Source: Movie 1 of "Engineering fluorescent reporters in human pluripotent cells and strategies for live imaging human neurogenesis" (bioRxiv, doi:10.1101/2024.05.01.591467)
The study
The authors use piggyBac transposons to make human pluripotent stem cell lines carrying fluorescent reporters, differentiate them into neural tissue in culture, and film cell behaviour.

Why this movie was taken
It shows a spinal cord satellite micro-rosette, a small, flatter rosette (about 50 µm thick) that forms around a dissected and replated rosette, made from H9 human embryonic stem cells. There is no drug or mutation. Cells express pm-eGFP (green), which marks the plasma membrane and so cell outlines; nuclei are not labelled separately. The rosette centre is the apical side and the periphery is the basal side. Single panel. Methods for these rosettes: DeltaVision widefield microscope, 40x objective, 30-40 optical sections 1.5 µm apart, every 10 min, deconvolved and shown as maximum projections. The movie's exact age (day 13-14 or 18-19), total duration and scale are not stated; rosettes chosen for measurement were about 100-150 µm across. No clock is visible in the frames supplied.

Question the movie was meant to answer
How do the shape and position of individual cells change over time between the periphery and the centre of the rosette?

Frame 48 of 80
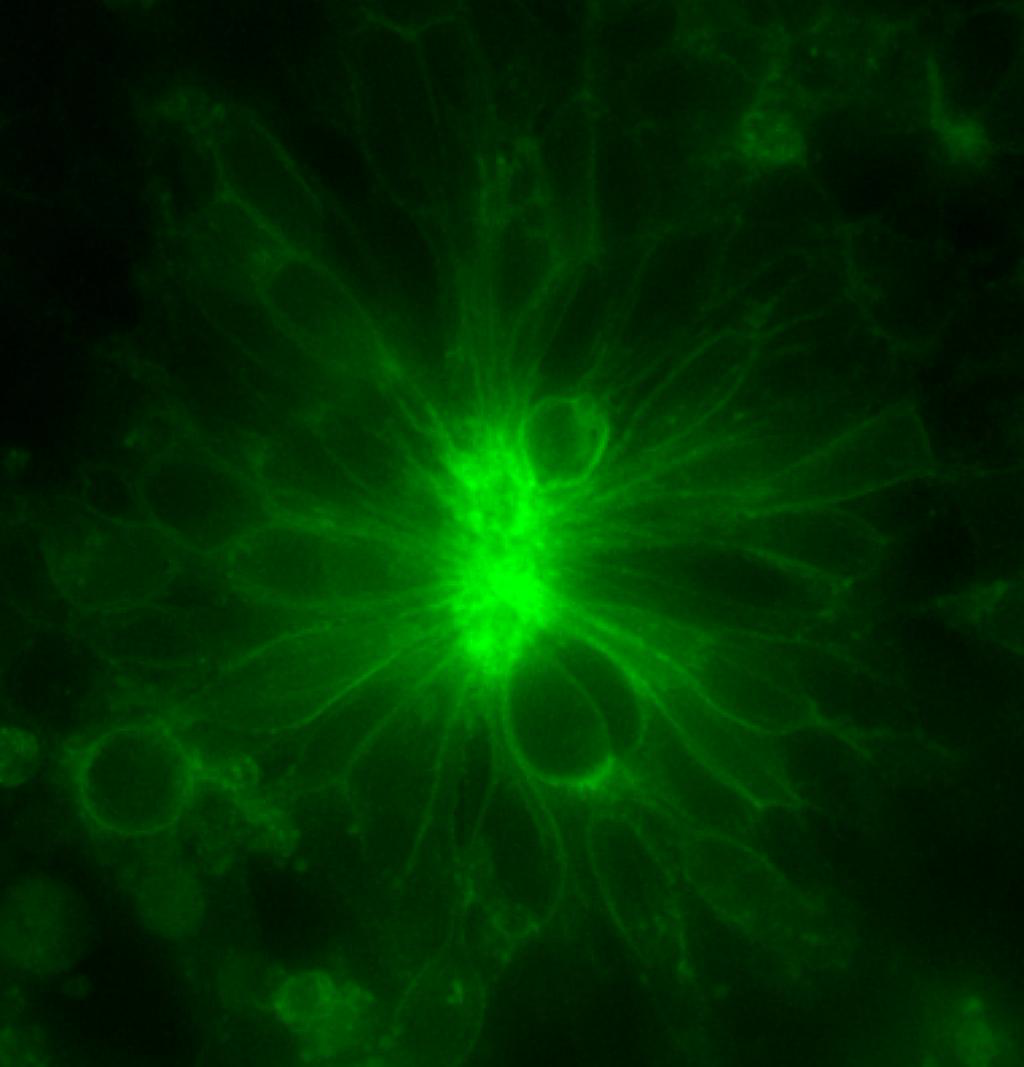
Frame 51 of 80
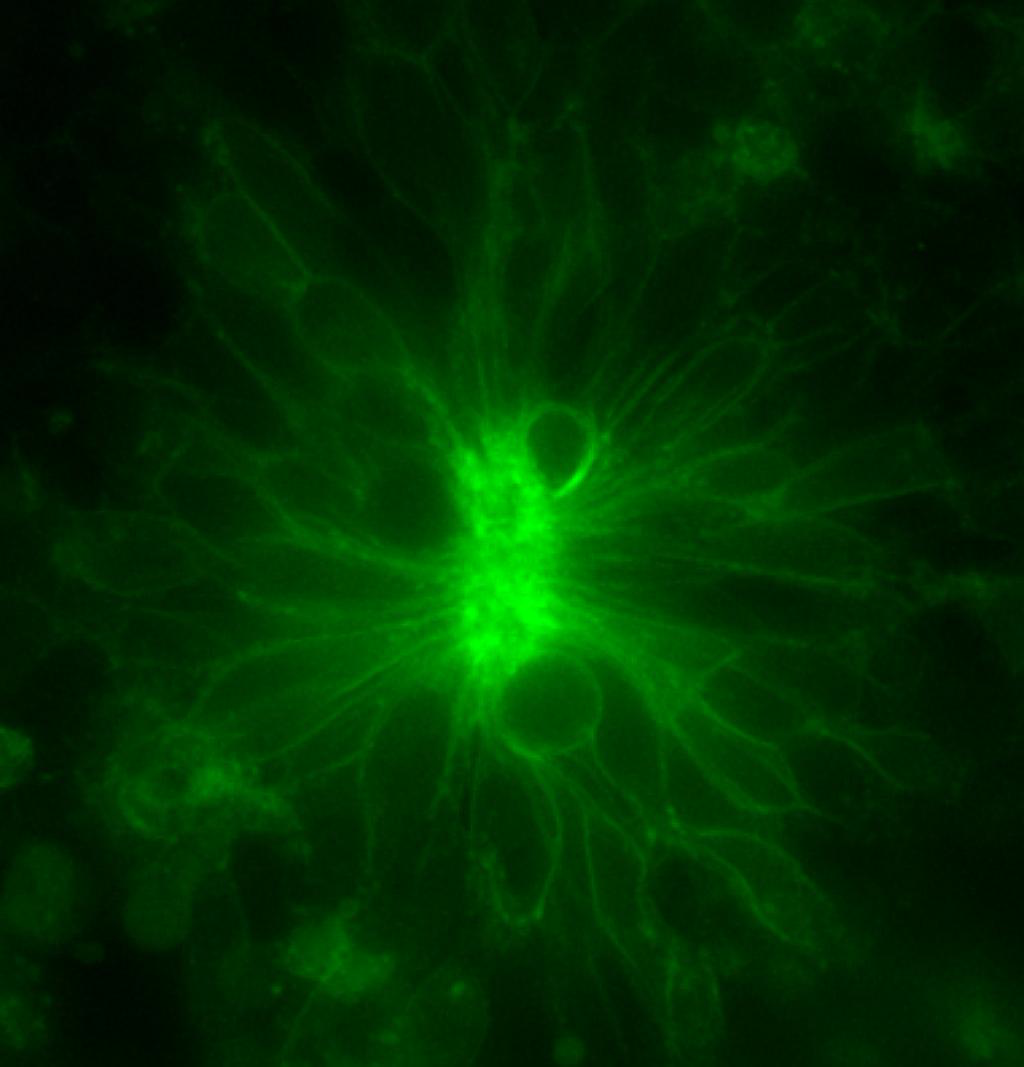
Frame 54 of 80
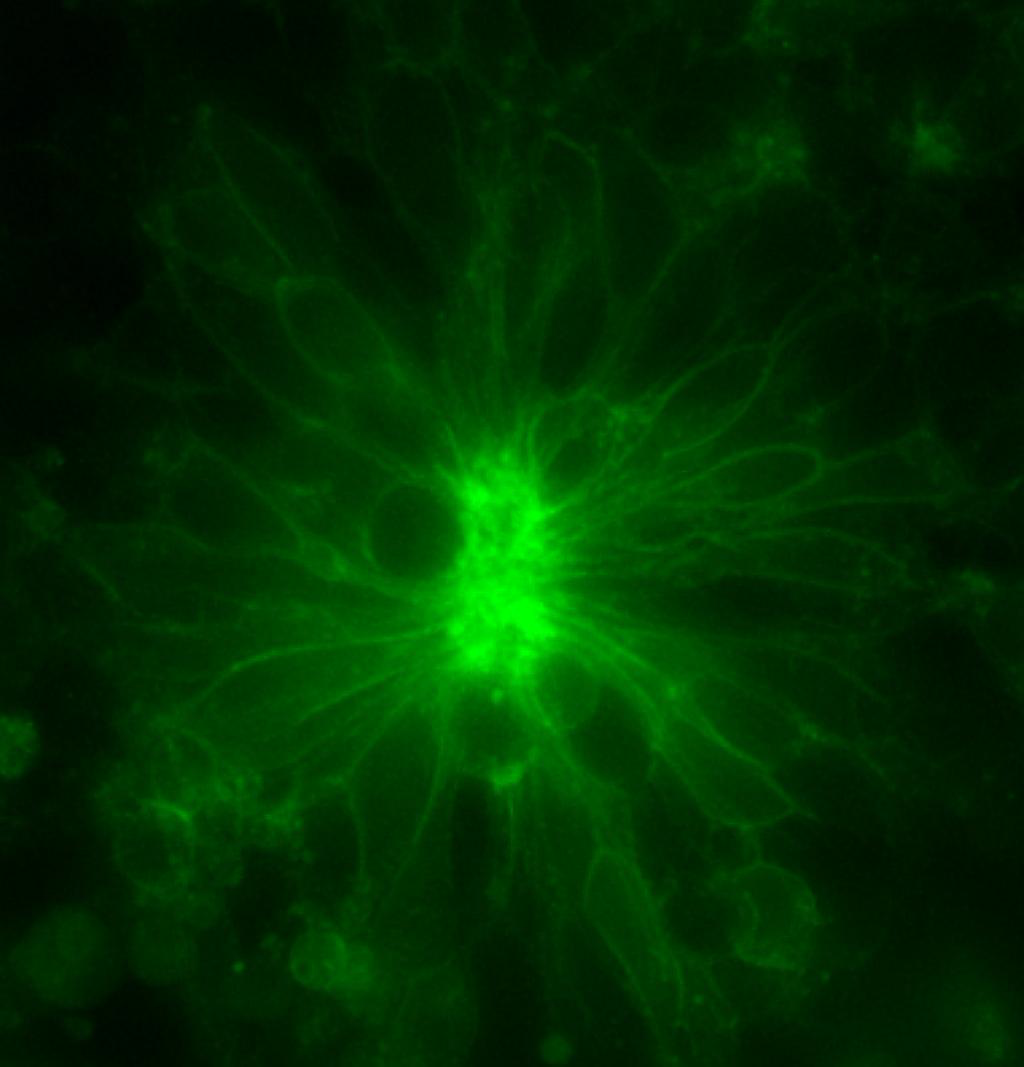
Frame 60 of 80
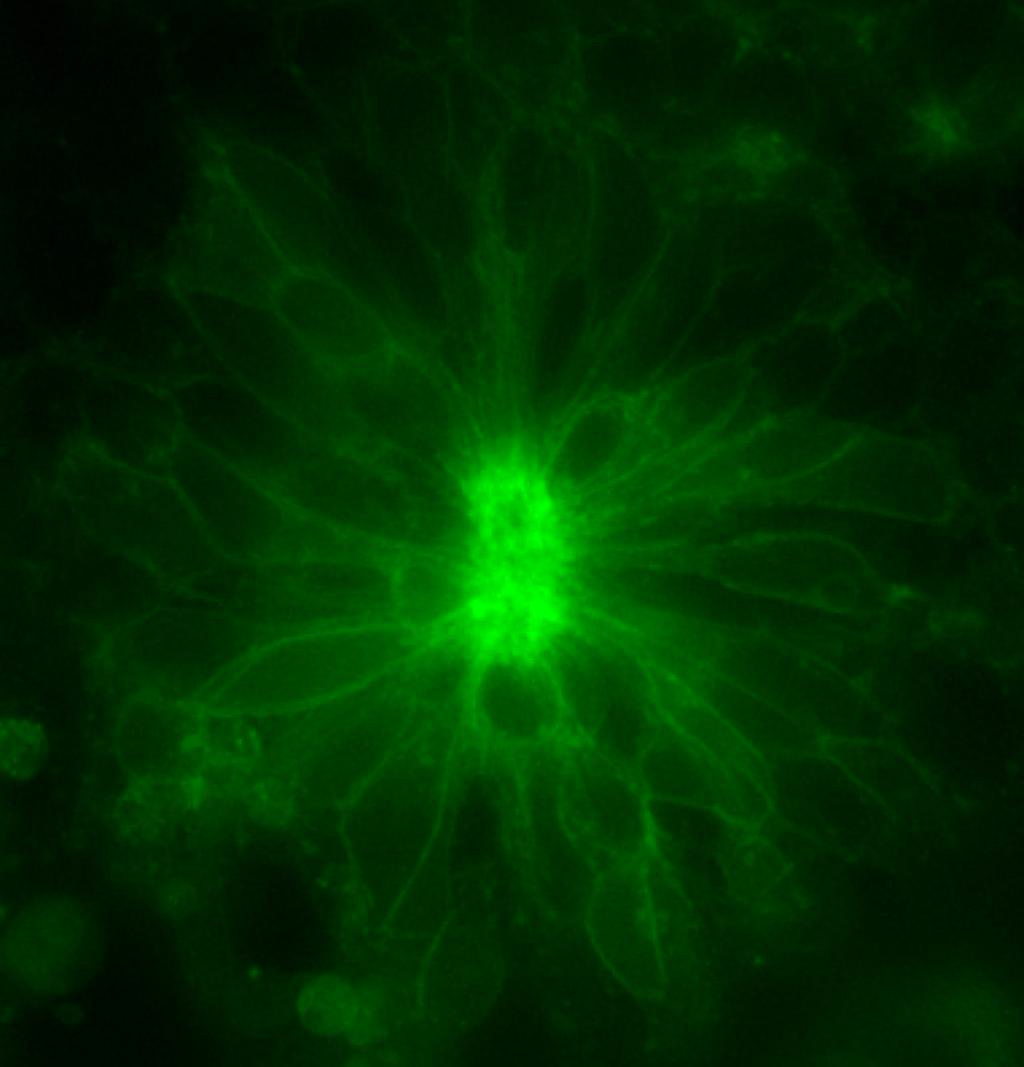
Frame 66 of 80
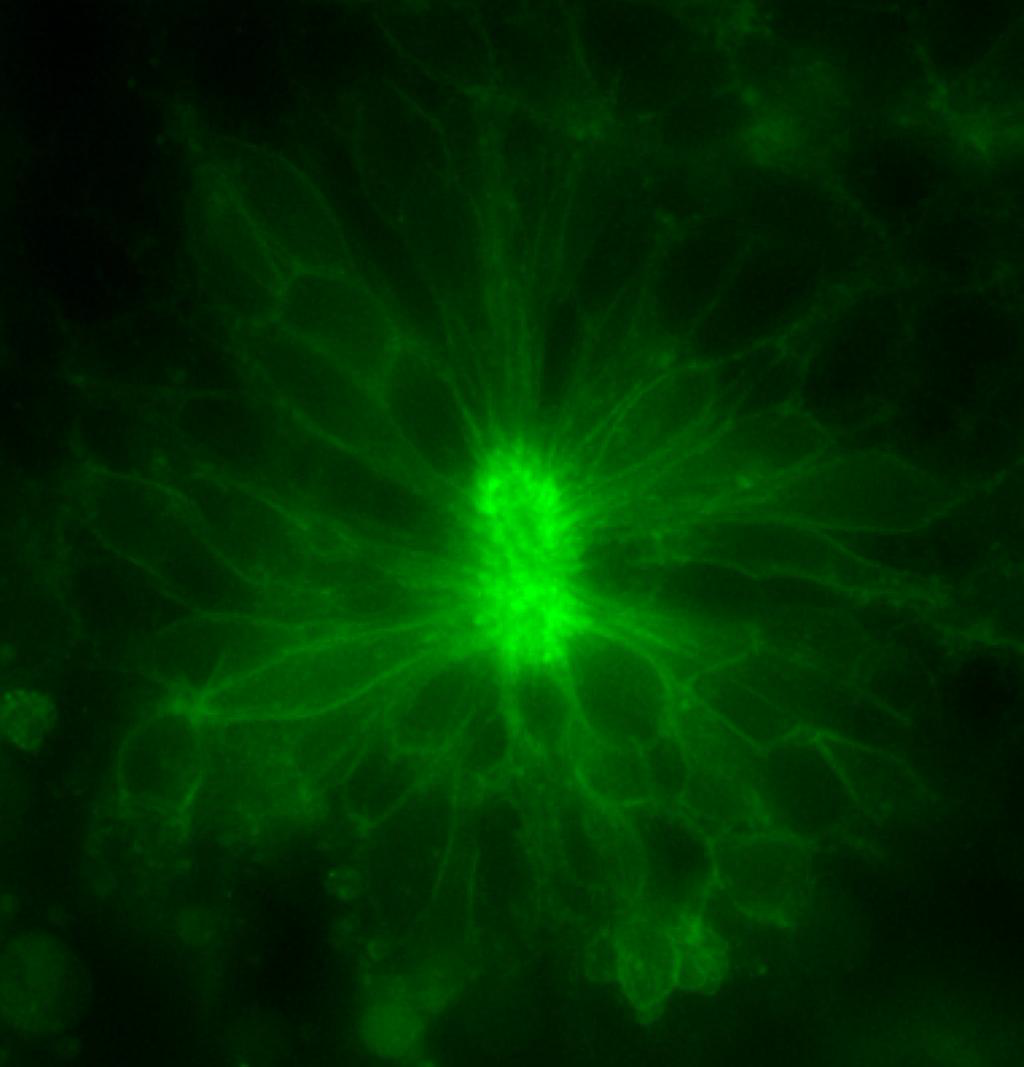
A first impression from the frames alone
Mitotic rounding bends neighbours into crescents, and their shape later recovers. Seen: a neighbour is squeezed into a crescent around the fourth cell (frames 48-50) and its wide part ends up more basal (51-54). Another is bent over the sixth cell (68-70), becomes compact (71-73) and elongates again after the circle has gone (75 on). Established: in mouse cortex rounding cells push neighbouring processes and the recoil helps move daughters (PMC5931692). Inference: division may passively shift interphase nuclei in this human spinal rosette. The forces are not shown.

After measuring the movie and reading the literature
Two dividing cells dent the cell beside them
In one human spinal cord rosette, a neighbouring cell was bent into a crescent at 2 of 6 inspected cell round-ups and later lost the dent, but whether the rounding cell pushed it, and whether its nucleus moved, was not tested.

The tests that would decide whether mitosis moves neighbouring nuclei could not be run: nuclei are unlabelled, there is no z-stack, and no force was perturbed. What follows concerns outlines of two neighbours in one rosette.

Progenitors divide beside the bright apical core, where they shorten and round up. In 2 of 6 inspected round-ups a neighbouring soma became a clear, measured crescent. At the fourth division two ovals lie side by side until frame 47; as the mother becomes a circle at 48-50 their common wall bows into the neighbour. Solidity goes 0.91, 0.82, 0.94. At the sixth it goes 0.97, 0.81, 0.97. Two elongated cells away from mitoses measure 0.93-0.95. The first division produced no crescent; one more showed a neighbour narrowed to a wedge by eye only.

Overlap in the projection is unlikely but not excluded: no second wall crosses the mother's interior at frames 49, 50, 69 and 70, while frame 48 is ambiguous.

Recovery differs. The sixth neighbour regains its elongated shape (aspect ratio 2.05, 1.22, 2.13), yet its deep dent has relaxed by frame 69 while the mother remains round to 71, so relaxation does not wait for division. The fourth loses about a third of its projected area, becomes convex again, but stays plump to frame 56.

Position gives weaker evidence. The fourth neighbour moves 22-28 pixels basally, at division and not during the squeeze. The sixth goes briefly basal, then into the vacated apical space, ending within its earlier range. A control cell's centroid moved 18 pixels in three frames, and the first-division neighbour moved about 39 pixels and back without a crescent. Own cell-cycle movement or measurement error could therefore explain the shifts.

I conclude that local indentation at these two round-ups is likely (80%), as an inference from timing and shape; a nuclear shift is untested (30%). None of the three other movies opened shows such a crescent, though their labels test it poorly.

The source paper uses Movie 1 for apical visiting time and does not mention neighbours. In mouse cortex, rounding cells are known to push neighbouring processes whose recoil helps daughters leave, with ablation and inhibitor evidence. What remains new is two human spinal examples with a bent soma. Next: uniform nuclear and membrane labels in 3D, with neighbour movement measured against distance from every mitosis.

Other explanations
Overlap at different depths in the projection (about 12%): no hidden wall inside the mother at 4 of 5 frames tested, frame 48 ambiguous; N4's lost area could have moved out of plane. Only the z-stack decides.
The neighbour's own cell-cycle movement (about 50% as the main cause of the position changes, under 10% for the crescent): supported by opposite behaviour of N4 and N6, the movement of the first-division neighbour without a crescent, and the control's 18 px movement. N6 rounds at 72-74 without dividing by frame 80.
Drift, focus or core-outline error: under 5% for the crescent, but could account for much of the 22-28 px shift.
Active pushing versus passive yielding: not distinguishable here.

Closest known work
PMC5931692 (opened passages), the nearest: in mouse cortex M-phase rounding laterally pushes neighbouring processes, whose recoil propels the daughters basally. Same: rounding displaces neighbours, which return. Differs: mouse cortex, thin processes, daughters are what moves, with ablation and blebbistatin tests. Left as new: two human spinal rosette cases in which a whole neighbour soma is bent, without a force test.
PMC4309187 (opened passages): review of ventricular-zone crowding and passive nuclear movement.
PMC4608579 (opened passages): live H9 rosettes; no neighbour deformation in the passages found.
PMC7538155 and PMC7539203 (abstracts only): crowding drives nuclear movement in zebrafish retina; rounding relies on deforming surrounding tissue.
PMC3101991 could not be opened.

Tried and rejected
Automatic wall tracking: single-frame jumps of 13-18 px in controls, and the N6 track failed; only four-frame net shifts are used, and they do not test N6. Movie 2 nuclei: mosaic label and saturation; one nucleus basal to a mitosis stays near its place over frames 119-123, which does not support displacement. A first jitter run gave no output, rerun as a check. Rejected: the general claim that neighbours end more basal (1 of 2), and the statement in my first draft that the dent disappears only at division or loss of the circle (N6 contradicts it). No physical scale was used.

